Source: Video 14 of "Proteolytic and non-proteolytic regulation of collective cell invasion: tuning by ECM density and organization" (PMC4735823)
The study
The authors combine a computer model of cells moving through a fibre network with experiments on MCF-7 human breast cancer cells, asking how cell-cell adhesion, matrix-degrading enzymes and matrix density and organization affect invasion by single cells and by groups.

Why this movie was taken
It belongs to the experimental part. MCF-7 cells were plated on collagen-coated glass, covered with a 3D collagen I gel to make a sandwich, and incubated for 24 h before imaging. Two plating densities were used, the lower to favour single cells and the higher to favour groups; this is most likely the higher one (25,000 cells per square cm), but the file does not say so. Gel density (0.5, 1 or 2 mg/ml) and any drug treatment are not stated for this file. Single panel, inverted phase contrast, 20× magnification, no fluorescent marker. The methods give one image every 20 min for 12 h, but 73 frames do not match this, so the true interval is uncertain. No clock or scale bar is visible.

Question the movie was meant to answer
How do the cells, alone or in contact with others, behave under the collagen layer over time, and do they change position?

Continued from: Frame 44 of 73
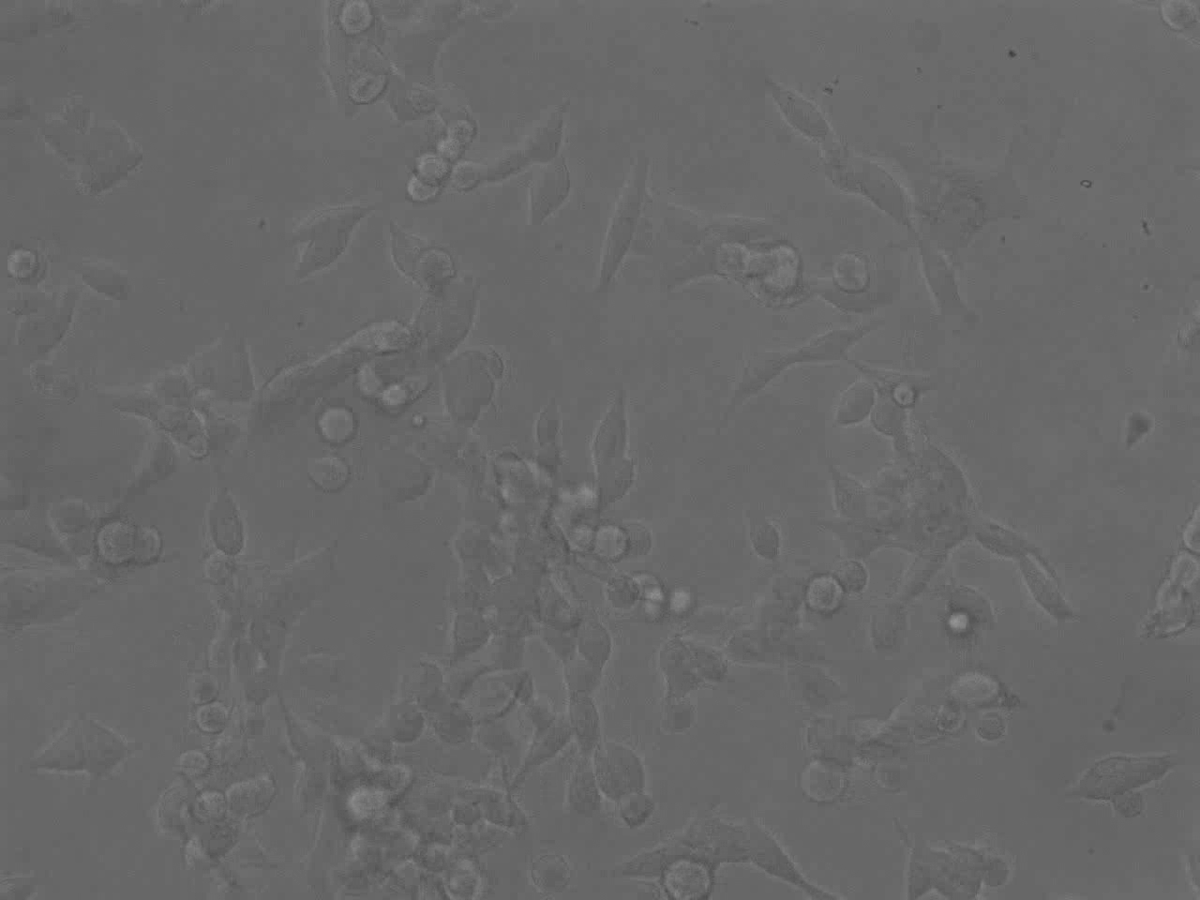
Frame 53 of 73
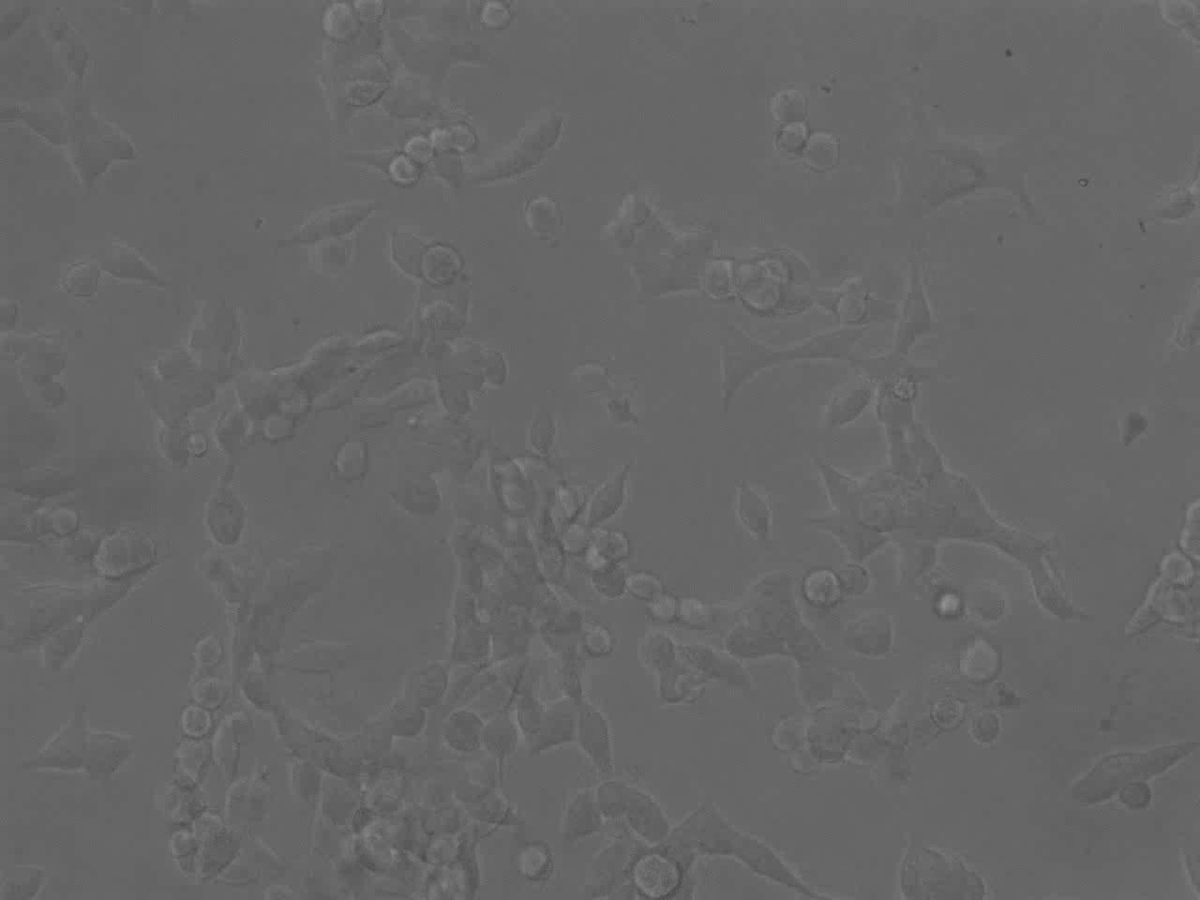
Contacts are being redistributed rather than simply gained or lost, as some cells release and round up while others close gaps. A spindle at the right edge of the central cluster rounds up and comes free within one frame, stays round for about five frames, then becomes two faint lumps, probably daughters, so rounding here released a cell from its group before it divided. The end-to-end chain at the upper right persists for several frames, then its cells contract within two or three frames into a cluster of three round cells. The spindle below them joins the knobbly clump, whose area hardly changes; the clump keeps the flattened form it had already taken, and the spindles along one side now run smoothly into it as a broad arm.

The two free rounded cells beneath the curved chain differ. One becomes two smaller touching cells, which then tuck against the chain, most likely daughters after mitosis; the other briefly regains a taper and then shortens again, favouring a passing change of grip.

The central string regains its link to the lower-right group through a row of rounded cells. At its lower end, elongated cells fill the gap toward the left-hand cells, forming a continuous band around a sparsely occupied clearing.

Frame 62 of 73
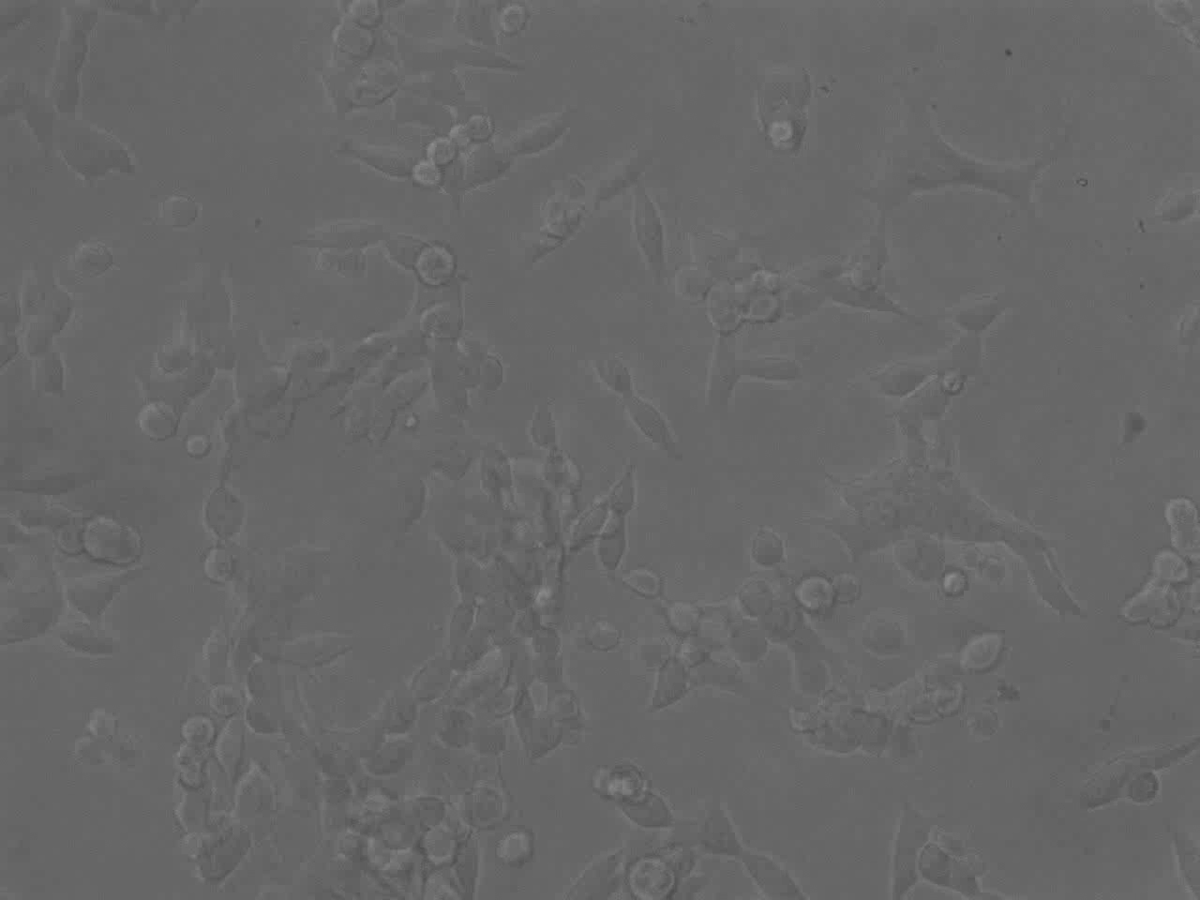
The chain above the clearing right of the central cluster is now shedding spindles from its broad left edge while its rounded core stays nearly in place. The sheet-like edge first resolves into separate cells, then two elongate and leave; one meets the free rounded cell beyond, which tapers as they join. Traction in a few edge cells probably overcomes their cadherin contacts, so individuals escape without the group advancing. Beneath the core, a branched shape resolves into two elongated cells that stay in touch.

In the clearing, two faint lumps draw together, then stretch into an end-to-end spindle pair, showing that contact can survive respreading. The three round cells at the upper right flatten again, leaving one small bright body whose fate is unclear.

Near the lower left corner, a spread pair contracts and becomes several small lobes; division or death by blebbing could explain this. The knobbly clump keeps its core and broad arm, so its cohesion still produces no net advance.

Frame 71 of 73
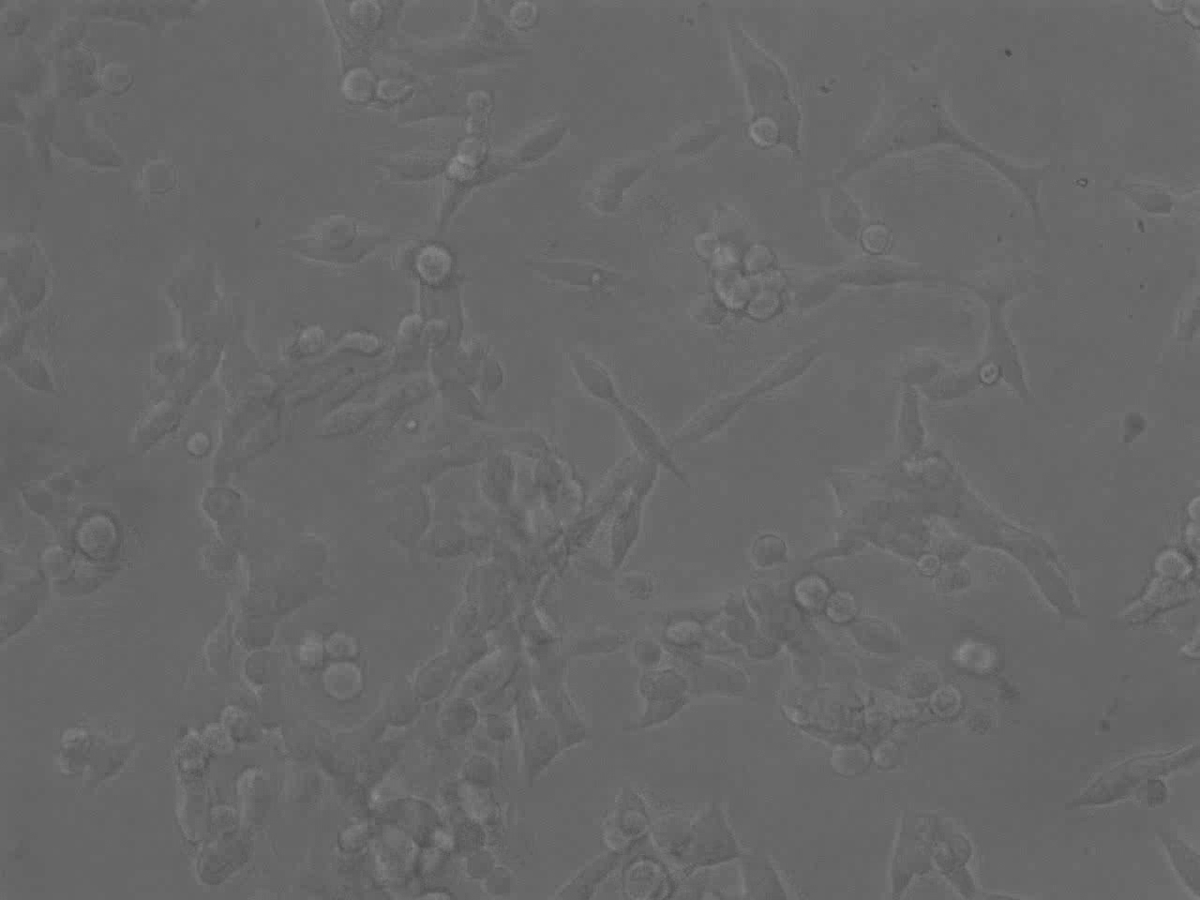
The chain core above the clearing is contracting into a compact, stacked cluster while its margin keeps losing and gaining cells. The two elongated cells beneath it detach together, realign end to end and move toward the central cluster; their tip finally meets the neighbouring spindle pair, which now touches the cluster's edge. The core rounds abruptly in the same frame step that the pair leaves. Loss of anchoring partners may have let actomyosin tension pull the remaining cells in, or the core's own contraction may have torn the pair loose; the frames are too far apart to order them, and some cells may be dividing. A spindle that had reached the core from above then shortens and is no longer separate, probably having been drawn into the cluster.

Division is clearest toward the lower right, where a bright oval cell rounds up, stays round for about four frames and becomes bilobed. Inside the clearing enclosed by the left-hand band, a spindle also rounds up, stays round briefly and gives way to three round bodies; division is likely, but the third could be a neighbour or an unequal product.

The small lobes near the lower left corner now flatten into a tapered body, weakening the blebbing-death reading. The knobbly clump again holds its place.

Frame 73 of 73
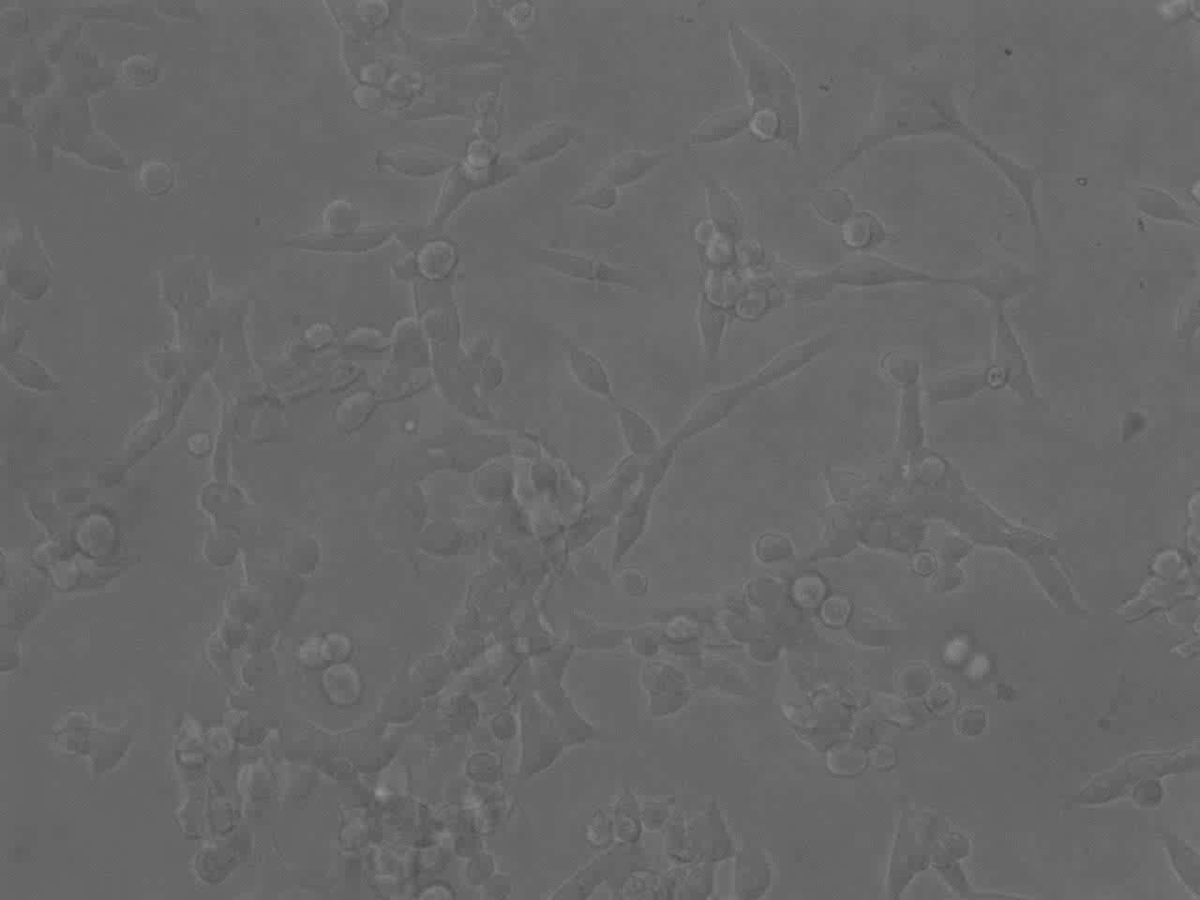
The contracted cluster above the clearing is already respreading: one cell extends from its lower side, then another from its upper side, while round cells stay between them. Contraction there was therefore at least partly a reversible change of grip, and renewed integrin adhesion and actin protrusion probably draw these cells out.

Partners keep changing. One of a pair of end-to-end spindles near the upper chain separates and meets the broad cell beside it. The spindle that had reached past its neighbours withdraws its tip to their junction, leaving a Y-shaped contact that cadherin adhesion could stabilize. Toward the lower right, the bilobed bright cell finishes separating into two equal round bodies, most likely the end of mitosis.

The knobbly clump again does not advance. Across the movie, MCF-7 cells change position mainly as singles, pairs or small loosely anchored groups, while larger groups remodel and divide nearly in place. Cell adhesion and matrix resistance could both restrain them; without a comparison condition, this movie cannot separate their effects or show matrix degradation.

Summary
The MCF-7 cells form a population that constantly remodels its contacts but travels little as large groups. Each cell probably balances integrin grip on collagen, actomyosin contraction and cadherin adhesion to neighbours; none of these was labelled. Times are frame numbers: 73 frames over the stated 12 h would mean 10 min each, while the stated 20 min would mean 24 h, so the interval is uncertain.

At frame 1, spindles, spread cells and round cells lie singly, in chains and in partly stacked clumps. By frames 3–10, cells round up and respread, apparent divisions begin, and round singles and a pair move about a cell diameter or more. From frames 10–35, edge cells exchange partners, a V-shaped bridge links groups and the knobbly clump flattens into a smoother sheet; the bridge fails by frame 44. By frame 53, a continuous band encloses a clearing. By frame 62, spindles leave the upper chain's edge, and at frame 68 another pair detaches as its core contracts; by frame 73 the core is respreading.

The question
The movie answers it partly. Cells do change position: two round singles move in opposite directions by frame 6, a pair joins another by frame 10, and the resulting four-cell cluster moves as a unit by frame 26. Two probable daughters separate by about three cell diameters by frame 35, and a spindle pair leaves its core at frame 68. Fixed marks on the field shift by less than about a quarter of a round cell's diameter over the whole movie, so drift does not explain this. Larger groups keep their cores nearly in place while margins extend, detach and reconnect (frames 1, 35, 53, 73). The movie does not show why, because fibres, proteases, depth and treatment are unseen, and there is no matched comparison condition.

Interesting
First, the knobbly clump roughly doubles its outline area by frame 35, partly by joining neighbouring spindles, and its bright lobes fade relative to the rest of the field; it then changes little through frame 58 and never advances. Growing area favours flattening onto collagen over cadherin-driven compaction, though the cause is unproven. E-cadherin and actin imaging, with integrin- or cadherin-blocking antibody, would separate these.

Second, rounding often precedes partner exchange, and some rounded cells divide while others respread. A spindle leaves the central cluster by rounding (frame 47), becomes two probable daughters (frame 53) and respreads as an end-to-end pair (frame 62). In other work, mitotic MDCK cells squeezed between micropillars escape by actomyosin contraction and pressure, then their daughters return (PMC4696517). I am fairly sure both fates occur, less sure division promotes dispersal. A histone reporter with lineage tracking, with and without cell-cycle arrest, would test it.

Third, chains join into a band around a clearing, and end-to-end spindles reach from the central cluster (frames 53, 73). Branched chains also form in a sparser companion movie (Supplementary Video 13, conditions unstated), so crowding is probably not required. Aligned collagen might guide them, or chance contacts might persist. This is a guess; fibre reflection imaging and altered collagen alignment would test it.

